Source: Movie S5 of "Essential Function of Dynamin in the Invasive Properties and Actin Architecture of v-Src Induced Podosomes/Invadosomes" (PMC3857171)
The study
The authors ask what the GTPase dynamin does at invadosomes, actin-based adhesion structures that degrade matrix and can group into rings (rosettes), in mouse embryonic fibroblasts transformed with v-Src. One approach fuses dynamin 2 to KillerRed, a red fluorescent protein that produces reactive oxygen species when illuminated, to inactivate the fused protein within minutes.

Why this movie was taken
It is a control for that approach. The cell lacks dynamin 1 but keeps its own dynamin 2 (SKO-v-Src-MEF). It expresses KillerRed alone, not fused to dynamin, and GFP-paxillin, a marker of adhesion structures (invadosomes and focal adhesions). Live widefield fluorescence at 0.066 Hz (about 15 s per frame); imaging was paused for about 45 s of illumination to activate KillerRed. The frame of the illumination is not stated. Panels, unlabelled and inferred: left, GFP-paxillin in inverted grey (dark is bright); middle, KillerRed in inverted grey; right, merge (paxillin green, KillerRed red). No printed clock or scale bar.

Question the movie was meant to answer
What, if anything, happens to the invadosome ring and other paxillin-marked adhesions after illumination of untargeted KillerRed?

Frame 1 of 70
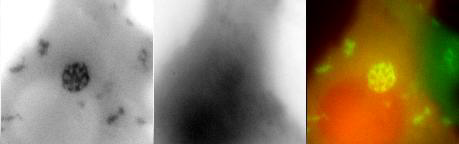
The v-Src-transformed fibroblast has gathered its invadosomes into a compact rosette beside the nucleus, and smaller paxillin-positive adhesions lie nearer its margins. In other work, Src activity drives such structures: phosphorylated scaffolds, paxillin among them, link integrins to branched actin assembly, while proteases delivered there digest matrix. Rosettes typically grow by adding new units and losing old ones, so their persistence reflects continuous turnover. Here GFP-paxillin resolves the rosette as a nearly filled disc of dense puncta rather than an open ring, probably an early or compact stage. The elongated peripheral patches could be focal adhesions or small invadosome groups; paxillin alone cannot separate them.

Untargeted KillerRed spreads diffusely and is strongest over the rounded, paxillin-poor region that is probably the nucleus, with no clear concentration at the rosette. The rosette's overlap in the merge therefore mostly reflects bright paxillin over a diffuse KillerRed background. KillerRed is still bright, consistent with a cell not yet illuminated. Activation should release short-lived oxidants throughout the cell rather than next to dynamin 2, testing whether oxidation or light alone disrupts adhesions. A neighbour with GFP-paxillin but little KillerRed offers a partial, incidental comparison, if it stays in view.

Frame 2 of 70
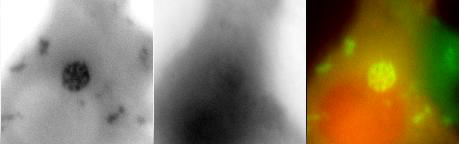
The rosette and the peripheral adhesions hold their places and outlines over this single interval of about 15 s, so the cell shows no assembly, loss or outward expansion. The rosette remains a compact, nearly filled disc. Its puncta are less sharply separated, but the peripheral patches soften at the same time, which fits a slight focus shift better than invadosomes fusing or paxillin leaving them. Paxillin molecules may still be exchanging with the cytosolic pool, since in other adhesions they turn over within seconds to minutes while the structure persists, but steady fluorescence cannot show that.

KillerRed stays diffuse and is at most marginally dimmer. Activation usually bleaches the protein substantially, so the main illumination has probably not happened yet, and this interval serves as provisional baseline.

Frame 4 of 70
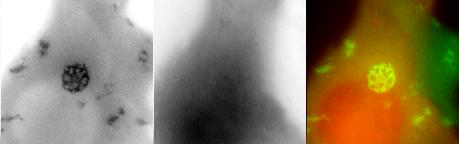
The rosette keeps its diameter and position through these roughly 30 s, and its architecture now becomes readable: paxillin forms a connected mesh around small paxillin-poor spots. In other work on podosomes and related invadosomes, paxillin sits in an adhesive zone around an actin-rich core, so the pale spots are probably cores, though actin is unlabelled here. This corrects my description of a disc of dense puncta: the rosette is better read as many tightly packed units sharing paxillin-rich borders.

The peripheral adhesions, and those in the KillerRed-poor neighbour, sharpen at the same time, so returning focus explains the change better than paxillin redistribution. The faint cluster between the rosette and the lower peripheral adhesion also becomes clearer, but it was already hinted at, so new assembly is not established.

KillerRed remains bright and diffuse with only slight dimming, giving no sign of strong activation. The adhesions still look like an intact, provisional pre-illumination baseline.

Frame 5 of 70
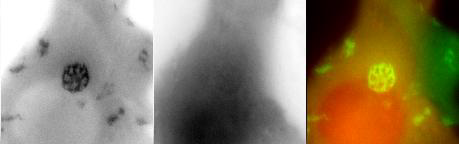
The rosette stays structurally stable over this single interval of about 15 s, keeping its diameter, its place beside the nucleus and its paxillin mesh. Several paxillin-poor spots, clearest along its nucleus-distant and left sides, can be matched between the two frames, which supports reading the mesh as a real arrangement of packed units. If those spots are actin cores, their persistence is expected, since podosome and invadosome cores in other cells usually last for minutes. Small differences in mesh contrast elsewhere are too slight to show units being added or lost.

The peripheral adhesions and the faint cluster also persist, with no clear growth or disassembly. KillerRed dims slightly again but remains strong and diffuse, which fits gradual bleaching by the imaging light. That light may already release a little oxidant, but the adhesions show no visible response, so this still serves as provisional baseline.

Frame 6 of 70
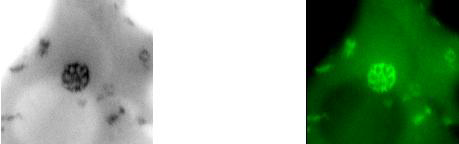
KillerRed has probably just been activated. Its signal drops from strong to undetectable across the whole cell in one interval, unlike the earlier slow dimming. KillerRed bleaches as it generates reactive oxygen species, so the roughly 45 s illumination pause most likely falls here, making this gap longer than 15 s. The panel is blank, so residual signal below the display range is possible; in a companion movie of dynamin 2–KillerRed, faint spots survive a similar step, which favours bleaching over a channel simply switched off. Bleaching would show that the light reached KillerRed, but does not measure the oxidant dose.

The adhesions survive this step. The rosette keeps its diameter, position and paxillin mesh, and the peripheral adhesions remain. The haze in the paxillin channel falls by about a quarter over the nucleus, where KillerRed was strongest, while it rises in the KillerRed-poor neighbour. Lost KillerRed leaking into that channel, perhaps with a display rescale, explains this better than paxillin leaving the nucleus. The neighbour's adhesion now looks more ring-like; turnover or focus could explain that. Diffuse oxidants, if released, have therefore not immediately dismantled paxillin's scaffold. Slower effects on invadosome turnover need later frames.

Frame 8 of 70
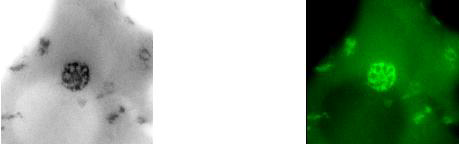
The rosette stays assembled through about 30 s more, keeping its diameter, its place beside the nucleus and a paxillin mesh around pale spots. The mesh blurs briefly and then sharpens, together with the peripheral adhesions, so a passing focus change explains this better than paxillin leaving and returning. Some borders within the mesh look rearranged, which could be ordinary turnover of individual units, but the change is too small to separate from focus.

The peripheral adhesions show no clear loss or growth. The KillerRed-poor neighbour's adhesion again resolves as a small ring, which makes that organization more credible, though not newly formed.

KillerRed remains undetectable, as lasting bleaching would predict, although an unacquired channel would look the same. If activation did occur, most of the oxidants have probably already reacted, so later effects would depend on lasting damage to proteins or lipids. So far, no such damage is visible in the adhesion scaffold.

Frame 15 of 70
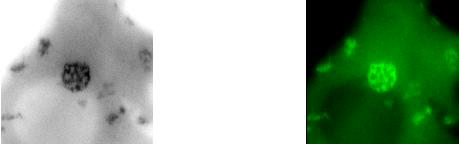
The rosette keeps its diameter and its place beside the nucleus for about 105 s more, but its interior is slowly remodelling. The paxillin borders shift gradually: pale spots become more distinct on the left side, and the nucleus-distant edge flattens slightly. Because equally sharp moments show different border patterns, focus alone no longer explains the rearrangement I left open earlier. Individual units are probably turning over or being repacked by local actin assembly and contractility, with losses roughly balanced by replacement, though without an actin label no single unit can be followed from birth to loss.

The peripheral adhesions and the faint cluster persist, as does the neighbour's small ring. Some patches look shorter or thicker, but they soften together at the end, so disassembly is not established. The cell margin neither retracts nor blebs.

KillerRed stays undetectable. If activation occurred at the earlier drop, the scaffold has now survived over two minutes, without evident freezing or collapse. Slower effects remain possible.

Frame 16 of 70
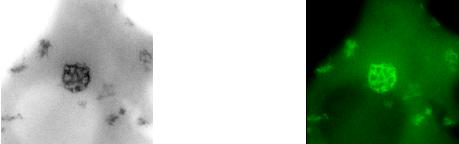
The rosette holds its diameter and its place beside the nucleus over this single interval of about 15 s, with no unit clearly gained or lost. Its paxillin borders become finer, and the pale spot on its left side persists, so at least part of the mesh carries over unchanged. The peripheral adhesions, the faint cluster and the neighbour's small ring sharpen together with the rosette, which points to returning focus rather than paxillin redistributing. Their recovered outlines also show that the softening at the end of the last interval was not the start of disassembly.

The diffuse GFP-paxillin haze looks slightly fainter, but with focus changing and no matching rise in the adhesions, this is not evidence that cytosolic paxillin was recruited. KillerRed remains undetectable. If activation occurred at the earlier drop, the adhesion scaffold still shows no delayed collapse, expansion or cell retraction.

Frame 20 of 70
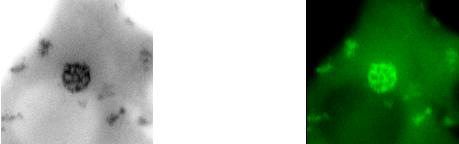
The rosette keeps its diameter and its place beside the nucleus for about 60 s more, while its interior continues to remodel slowly. A rounded pale spot near the nucleus-distant margin is distinct early on, then its borders are redrawn while the mesh is still sharp, so focus alone is a poor explanation. Individual units are probably being lost, replaced or repacked inside a stable outline. With no net expansion, any addition and loss must be roughly balanced. The fuller, rounder look at the end comes with softening of every adhesion and a stronger haze, so it does not show paxillin recruitment.

The peripheral adhesions and the faint cluster with its thin streak persist, and the cell margin does not retract. KillerRed remains undetectable. If activation occurred at the earlier drop, the scaffold has now lasted over three minutes, with continued remodelling arguing against both collapse and complete arrest of its dynamics.

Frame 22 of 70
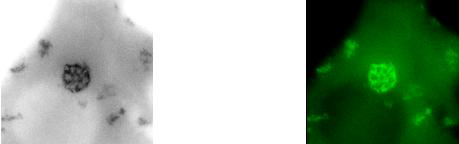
The rosette stays assembled for about 30 s more, with unchanged diameter and position. Its large left-hand pale spot persists throughout, so at least one unit, or a gap between units, outlasts this interval. Paxillin borders around smaller spots near the nucleus-distant edge become easier to trace, but the peripheral adhesions sharpen and the cytoplasmic haze weakens at the same time. Returning focus is therefore the simplest explanation, and this interval adds no firm evidence for unit turnover. It also supports reading the rosette's fuller look in the last note as blur rather than recruitment.

The peripheral patch nearest the left cell margin now resolves into fine streaks, probably separate paxillin plaques that were blurred together rather than newly split. The faint cluster beside the rosette persists, and the cell margin stays put.

KillerRed remains undetectable. If activation occurred at the earlier drop, the adhesions have now survived about four minutes without collapse or net expansion.

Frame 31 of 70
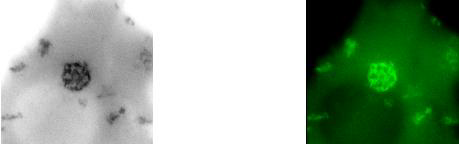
The cell strengthens a small adhesion near its nucleus-distant margin while the rosette persists. Over about 135 s this faint paxillin patch becomes a clear ring and gains roughly 1.5-fold in contrast, while the rosette and the adhesion beside the nucleus change little at similar sharpness. Focus alone is therefore a poor explanation, and paxillin is probably being added as the patch reorganizes around a pale centre. It could be a small invadosome group or a remodelling focal adhesion, which paxillin alone cannot separate.

The faint cluster beside the rosette keeps its streak and its broad upper part. Its upper contrast wavers slightly, dipping in the last frame, but shows no sustained loss.

The rosette keeps its diameter and position, but its inner borders are redrawn and its pale spots become smaller and less regular, consistent with continued turnover or repacking of units without net growth.

KillerRed remains undetectable. If activation occurred at the earlier drop, over six minutes have passed, and adhesions are still being assembled rather than dismantled.

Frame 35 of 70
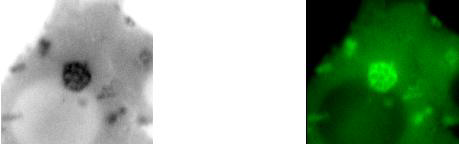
The cell adds paxillin to several small adhesions over about 60 s. The streak of the weak adhesion beside the rosette gains contrast by about a third while the mesh is still sharp, and the patch above it becomes easier to see; the ring near the nucleus-distant margin strengthens too. The rosette gains only about a tenth, so better focus or display can explain just part of this. Paxillin is probably joining integrin adhesions that were already present.

The rosette keeps its diameter, and its left pale spot stays recognisable while the borders shift modestly. Its fuller look at the end accompanies softening elsewhere and stronger haze, so it does not show recruitment.

The cell-free gap on the rosette's right, visible since the start, widens only slightly. Small lobes appear along the left margin while the adhesions are still sharp, then become more prominent as focus softens, so they are probably ruffles or small blebs rather than blur alone. KillerRed remains undetectable. If activation occurred at the earlier drop, over seven minutes have passed without rosette collapse or expansion, and adhesion assembly still works.

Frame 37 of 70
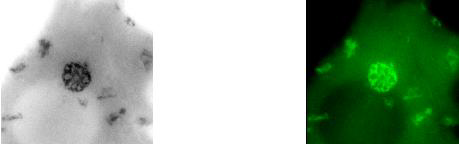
The rosette stays assembled for about 30 s more, with the same diameter and place beside the nucleus. Its fine paxillin mesh reappears in one interval and then holds nearly the same pattern in the next, with the left pale spot still recognisable. All adhesions sharpen and the haze weakens together, so this is focus returning rather than units forming, which confirms that the fuller look in the last note was blur.

The weak adhesion beside the rosette shows its streak plus a thin outline above it, so its upper part is probably a sparse, open patch of paxillin. A small adhesion at the nuclear edge resolves from a blurred spot into a hooked shape; it was already present.

The lobes along the left margin are gone within one or two intervals. Because they were already visible in a sharp frame, the cell probably made brief ruffles or blebs and withdrew them, although refocusing exaggerates the change; there is no lasting blebbing. KillerRed remains undetectable. If activation occurred at the earlier drop, nearly eight minutes have now passed without adhesion collapse or rosette expansion.

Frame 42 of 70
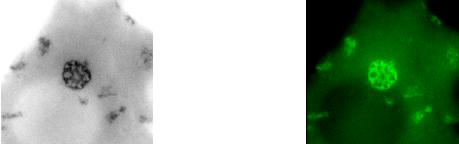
The rosette keeps remodelling inside a fixed outline for about 75 s more, and its mesh becomes more open. Between equally sharp moments at the start and end, the left pale spot persists while paxillin borders near the centre and lower edge are redrawn, leaving broader pale areas and a more continuous rim. Units are probably being lost, merging or repacking as local actin assembly and contractility shift. Since the pale spots looked smaller a few minutes ago, this fits fluctuation better than a steady trend. The centre could be starting to clear toward an open ring, but the diameter has not grown and cross-links still span it.

A small paxillin tuft on the nucleus-distant edge persists without growing into new units. The weak adhesion beside the rosette keeps its streak and sparse upper patch, and the peripheral adhesions remain.

KillerRed stays undetectable. If activation occurred at the earlier drop, the scaffold has remained intact and dynamic for about nine minutes.

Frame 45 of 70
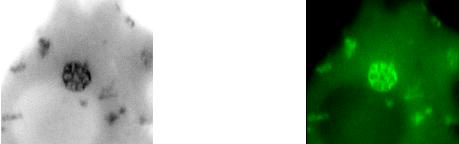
The rosette does not go on to hollow out. Over about 45 s its centre briefly forms a clear triangular pale area, which shrinks again as paxillin borders are redrawn, while the diameter and nearly continuous rim hold. This weakens my suggestion that an open ring was starting to form. The large left pale spot also gains faint internal paxillin strands while the mesh is still sharp, so that unit, or gap, is probably being subdivided or invaded by neighbouring adhesive borders. The thicker borders at the end come with softening of the other adhesions and do not show recruitment.

The cell's nucleus-distant end, faintly paler before, now thins into a visible notch between two flanks, probably local lamella retraction or thinning there. A small bulge appears on the left margin just before the softening, probably a ruffle or bleb; the adhesions beneath stay put. The weak adhesion keeps its streak, and a fine strand begins to rise obliquely from its upper patch.

KillerRed remains undetectable. If activation occurred at the earlier drop, the rosette is still remodelling locally about ten minutes later, without collapse or expansion.

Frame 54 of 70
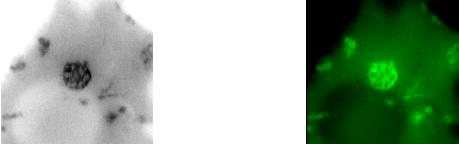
The rosette keeps redrawing its interior inside a fixed outline for about 135 s more. A narrow pale slit at its nucleus-distant edge seals at its outer end, leaving a small rounded pale spot just inside the rim, and the once-clear centre fills with weak paxillin signal and irregular borders. Units there are probably being repacked or replaced as actin and contractility shift. The left pale spot persists and is mostly open again, so the subdivision I suggested last time was partial or transient. The tuft on the nucleus-distant edge remains without enlarging the rosette.

The cell's nucleus-distant end keeps withdrawing or thinning: the notch there deepens at sharp moments, and lobes come and go along the left margin. The weak adhesion's streak strengthens and an oblique strand extends from it, so this adhesion is still being built. In the KillerRed-poor neighbour, the small invadosome group at the field edge shows two brighter puncta and then spreads around pale gaps, though the field cuts it off. Since that cell has little KillerRed, its change points to ordinary adhesion turnover.

KillerRed remains undetectable. If activation occurred at the earlier drop, about twelve minutes have passed with adhesions still intact and dynamic.

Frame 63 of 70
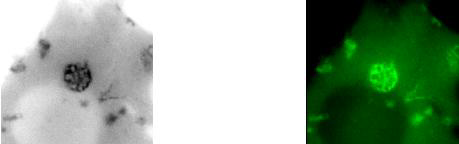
The rosette continues to replace or repack its units within an unchanged diameter for about 135 s more. The small rounded pale spot near its nucleus-distant edge persists and becomes larger and clearer by the end, beside a paxillin-dense patch. If pale spots mark actin cores, a growing core may be pushing paxillin aside there, though a widening gap between units would look the same. The large left pale spot is partly crossed by paxillin strands midway through, while the mesh is sharp, and is open again by the end, so its borders fluctuate. The centre's borders are redrawn without hollowing out, and the edge tuft still recruits no neighbouring units.

The neighbour's group at the field edge spreads over more area although its puncta are no brighter, so paxillin is probably still being added there. The upper-left peripheral adhesion becomes a more compact wedge, probably minor reshaping, and the weak adhesion keeps its streak and oblique strand. The notch at the cell's nucleus-distant end is deeper by the end, consistent with slow local retraction or thinning.

KillerRed remains undetectable. If activation occurred at the earlier drop, more than fourteen minutes have passed with local turnover continuing and no rosette collapse or expansion.

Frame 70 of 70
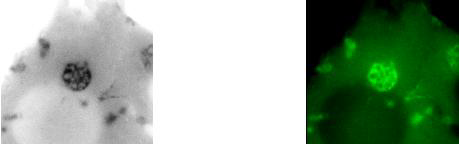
The rosette ends the movie assembled and still remodelling, with the same diameter beside the nucleus after about 105 s more. Its paxillin borders are redrawn around several rounded pale spots without clearing the centre, which fits continued turnover or repacking of units. The edge tuft remains but seeds no visible growth.

The cell's nucleus-distant end goes on retracting or thinning: its notch is now the deepest of the movie and holds a small isolated lobe, and another lobe briefly bulges from the left margin, probably a ruffle or bleb. The rosette and peripheral adhesions behind these margins persist. The neighbour's group at the field edge keeps its larger size around a widened pale gap, and the weak adhesion keeps its streak and oblique strand.

KillerRed remains undetectable. If activation occurred at the earlier drop, untargeted KillerRed has left the adhesions intact and dynamic for about sixteen minutes. This suggests that light and diffuse oxidants alone are not enough to dismantle or expand this rosette, though one cell with an unmeasured oxidant dose cannot exclude subtler effects, and the margin's slow retraction has no unilluminated comparison here.

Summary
In this v-Src-transformed fibroblast, paxillin links integrins to the actin machinery of invadosomes. The cell packs many probable units into a rosette beside the nucleus. Paxillin forms a mesh around pale spots, which may be actin cores, though actin is unlabelled.

During the first minute, KillerRed is diffuse and the adhesions are stable. At about 1.25 min (frame 6, nominal time), KillerRed becomes undetectable, probably because activation bleached it. The rosette survives and keeps its diameter, within about 3%, and its position to the end, about 16 min later.

Inside that outline, borders are slowly redrawn. The interior opens at about 10 min (frame 42), briefly clears further, then refills without becoming an open ring. Individual units are probably being replaced or repacked.

The peripheral adhesions persist with modest reshaping. A small adhesion near the nucleus-distant margin becomes a clear ring by about 7.5 min (frame 31). The weak adhesion beside the rosette persists throughout, gains paxillin along its streak from about 8 min, and extends an oblique strand from about 11 min. The cell's nucleus-distant end thins into a notch that is clear by about 11 min and deepens to the end, while brief lobes come and go on the left margin.

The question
After the probable activation, the invadosome rosette neither disperses nor expands, and the main peripheral adhesions persist. Frames 1 and 6 span the KillerRed loss; frames 22, 42 and 70 show the rosette at the same diameter with changing internal borders. Smaller adhesions even gain paxillin, which argues against lasting damage to assembly.

The companion movies sharpen this. With dynamin 2–KillerRed in a cell lacking both dynamins (Movie S4), the rosette disperses after the same kind of signal loss, losing more than half its contrast within about 10 min while small peripheral adhesions remain. With the same fusion in a cell that keeps its own dynamin 2 (Movie S7), or with dynamin 2 on an ordinary red protein (Movie S6), the rosettes remain. Together with this control, that pattern favours loss of dynamin 2 function over light or diffuse oxidants as the cause of dispersal.

The limits are that illumination is inferred from a blank channel, oxidant dose is unmeasured, the baseline is about one minute, and each condition is seen in one movie. Rosettes assembled de novo in Src-transformed NIH3T3 cells lasted a median of 204 min [PMC5765046], so surviving 16 min is expected and excludes only fast disruption. Turnover rate and matrix degradation were not measured.

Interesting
1. The rosette remodels internally without growing. Unit gain and loss may be balanced, or contractility and membrane tension may limit its size. I am confident about the stable diameter, but only moderately about unit turnover. Dual actin–paxillin TIRF imaging with photobleaching, with and without mild myosin inhibition, could test this.

2. The weak adhesion beside the rosette changes from a diffuse patch to thin, oblique strands (frames 6, 42 and 70). It may be reorganizing along actin or matrix fibres, perhaps toward a fibrillar adhesion. My confidence in the shape change is high, and in its identity low. Tensin, zyxin, α5 integrin and fibronectin labelling would help.

3. The nucleus-distant end of the cell slowly retracts or thins into a notch (frames 37, 51 and 70), with transient lobes elsewhere, while the adhesions remain. Normal migration, ruffling, blebbing or delayed phototoxic stress could cause this. The change is fairly certain, its cause is not. Membrane and actin imaging in illuminated KillerRed-negative cells, unilluminated KillerRed cells and antioxidant-treated cells would separate light, oxidant and spontaneous effects.

